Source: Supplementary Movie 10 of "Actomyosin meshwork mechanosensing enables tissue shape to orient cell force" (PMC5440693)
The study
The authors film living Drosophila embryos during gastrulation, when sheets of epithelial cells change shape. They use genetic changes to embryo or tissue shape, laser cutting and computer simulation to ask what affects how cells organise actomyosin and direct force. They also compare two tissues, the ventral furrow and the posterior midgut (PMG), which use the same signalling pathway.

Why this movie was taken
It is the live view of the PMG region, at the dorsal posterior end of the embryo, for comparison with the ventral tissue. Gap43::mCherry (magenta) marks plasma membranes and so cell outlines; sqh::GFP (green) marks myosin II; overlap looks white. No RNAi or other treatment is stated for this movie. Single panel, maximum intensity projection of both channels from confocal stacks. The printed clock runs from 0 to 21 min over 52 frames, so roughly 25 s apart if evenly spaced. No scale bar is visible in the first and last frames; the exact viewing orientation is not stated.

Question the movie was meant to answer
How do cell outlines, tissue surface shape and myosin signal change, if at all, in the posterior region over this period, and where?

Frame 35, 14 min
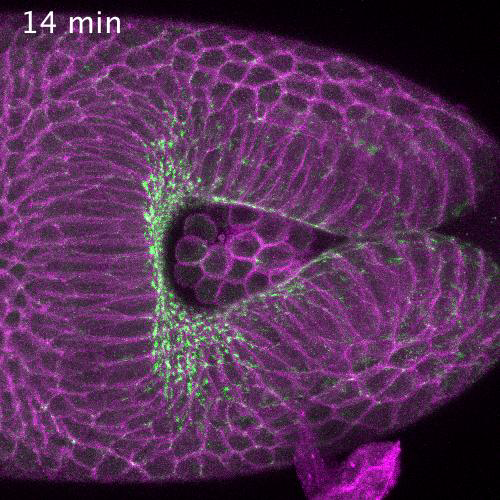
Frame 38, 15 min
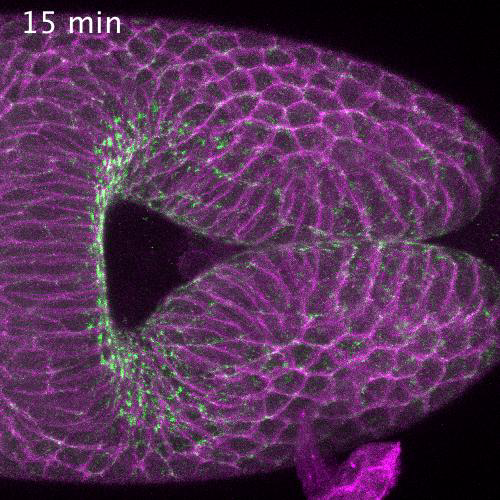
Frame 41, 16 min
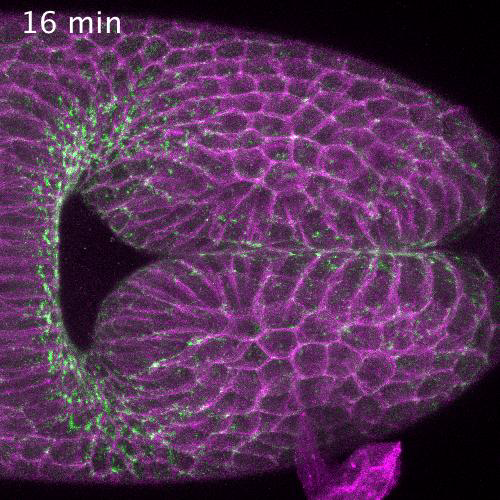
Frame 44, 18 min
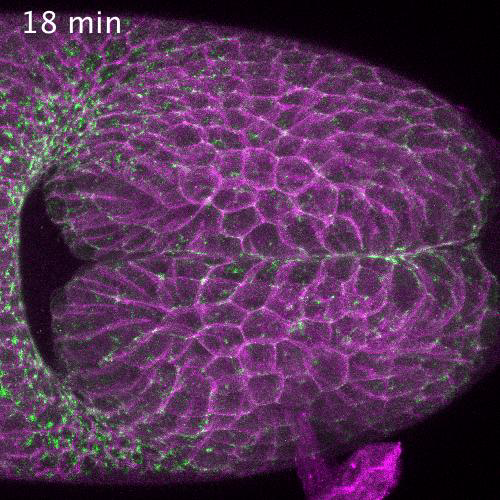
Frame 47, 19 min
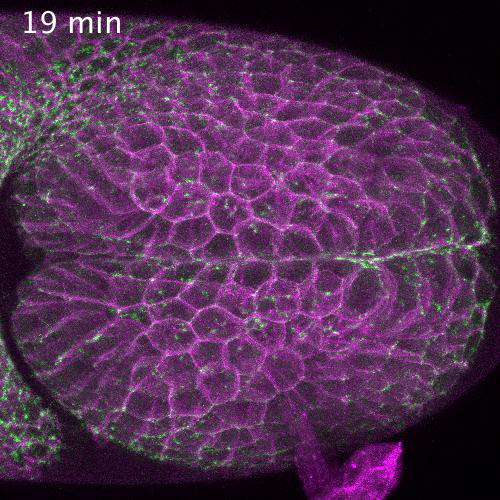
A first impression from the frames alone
The pocket and lobes become progressively left-right asymmetric. Seen in frames: from the first open-pocket views the seam tip lies nearer one corner of the mouth, so the lumen is larger toward the other flank. The anterior seam then drifts steadily toward that flank, and a dark cleft opens there (about frames 46-52). The lobe edge also leaves the embryo outline on that side. The opposite corner stays continuous and pinched, with dense myosin foci. At 0 min the open dorsal cells are near the middle, so a fixed mounting tilt is not an obvious explanation. Inference: either the embryo rolls about its long axis, or the invaginating tissue twists because traction or attachment to the vitelline envelope differs between flanks. Integrin-based attachment of this region to the envelope is reported in other work. The notes explain the cleft only as possible slight tilt and do not link it to the earlier off-centre seam.

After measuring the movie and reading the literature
Posterior fold and nearby tissue drift toward one flank
In this one fly embryo the inward-folding rear tissue, and the tissue just ahead of it, all slide toward the same flank as the fold moves forward, which looks at least partly like the embryo rolling inside its shell rather than the fold becoming lopsided.

Roll and tissue twist cannot be separated properly here: the needed test, comparing head or trunk landmarks with the seam, cannot be run because the field excludes them and there is no depth data. Everything below rests on one embryo in one movie.

The posterior midgut pocket opens at the dorsal rear, and the germband follows it forward as two lobes meeting at a myosin-lined seam. The drift toward the lower flank is real. Lobe tissue moves that way in 16 of 16 intervals from frame 36 to 52. The seam at x=350 moves from y 239 to 264 while the envelope midline stays put. The mouth's middle moves from 264 to 279, and the lower tissue edge withdraws by nearly 50 px at x=100 while the upper edge stays.

The mouth does not become more lopsided: the seam tip sits at 0.40 of its width at frame 38 and 0.41 at frame 46. The fold shifts as a unit.

Does the fold move relative to the embryo? A substitute test compared tissue ahead of the fold with the lobes in the same intervals. At matched distance from the midline, tissue ahead drifts toward the same flank in 16 of 16 intervals, summing to 6.9 degrees against 9.5 for the lobes, and both peak at frames 41-43. This favours a shared movement such as roll, and speaks against my earlier preference for veering. The angles are not equal, however: lobes exceed the tissue ahead in 6 of 6 near-midline intervals and 12 of 16 at the corners. Convergence and forward motion along a tilted seam may supply the excess.

Other results against a simple story: a weak same-sign trunk drift exists at frames 7-28, before the pocket opens, and the x=320-420 region moves the opposite way at frames 22-34. The estimator itself recovers synthetic rolls, though frame 37 depends on the assumed axis. The lower side is dimmer from frame 1, so the cleft and the myosin difference may be partly optical; myosin is not higher at the upper corner in absolute terms before the drift.

I give roll or shared slide 50%, veering 35%, tilt or depth alone 10%, and regulated anchorage or traction 5%. Cause is untested, and no attachment can be seen.

Figures 6 and 7 and Supplementary Figures 2 and 7 do not show this. The nearest paper opened, PMC12527943, reports rotated or distorted midlines after cephalic furrow loss. What remains here is a small drift in one untreated embryo, probably ordinary.

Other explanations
1. The posterior fold veers relative to the trunk, about 35% (alone or on top of roll). For: lobes exceed tissue ahead in 6 of 6 near-midline intervals and 12 of 16 corner intervals. Against: tissue ahead drifts the same way in 6 of 6 and 16 of 16. An earlier coarse measurement that seemed to show static upper-left tissue at f48-52 (median dy 0, whole-pixel) is not a good basis: the lower-left in that window moved +1, and the upper-left moved +2, +5, +2, +1 in the four earlier windows.

2. Mounting tilt or limited imaging depth as sole cause, about 10%; probably contributes to the cleft and myosin difference. For: lower limb dimmer from f1 (90 vs 119). Against: a fixed tilt gives no 25 px drift.

3. Regulated one-sided integrin anchorage or traction, about 5%. Untested here. Myosin bias toward the upper corner appears only from f38 and is reversed at f34-36.

4. Stage or sample drift: not supported; envelope stable and debris moves slightly the opposite way.

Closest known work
PMC12527943 (opened), nearest: after cephalic furrow loss the ventral midline is more often distorted or rotated than in sham controls (n=5 vs 4). Same: midline leaves its straight path during germband extension. Different: perturbed, ventral view, about 1.5 h. What is left as new is one untreated embryo seen dorsally with a small drift, which may be roll.
PMC12478147 (opened): same region; explains the triangular 'keyhole' mouth; no left-right drift in passages read.
PMC12527948 (opened): mentions distorted midlines; cauterised attachment to the envelope blocks extension.
PMC6794076 (opened): cites integrin adhesion to the vitelline membrane in Drosophila posterior folding; no one-sided drift in passages read.
PMC4636290 (opened): endoderm invagination pulls on the germband; no lateral bias in passages read.
PMC8985608 (tried, not open). Muenster 2019 and a Smits et al. paper on germband symmetry are leads from memory, not read.

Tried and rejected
- My first preference, veering at 50%, was lowered after a check: tissue ahead of the fold shares the drift in 16 of 16 intervals.
- Claim of static upper-left tissue: withdrawn as whole-pixel and selective.
- Claim that drift begins only with fast flow: narrowed, since weak same-sign trunk drift exists at f7-28.
- Dark-cell thresholding captured the embryo edge. First mouth segmentation empty, redone; f34-37 and f47-49 not used.
- First PIV saturated at 12 px, redone.
- Mirror-axis score noisy. Fat2-RNAi seam trace unreliable. Corner lobe values at f33-37 scattered, one at -0.87. A check failed (import error).

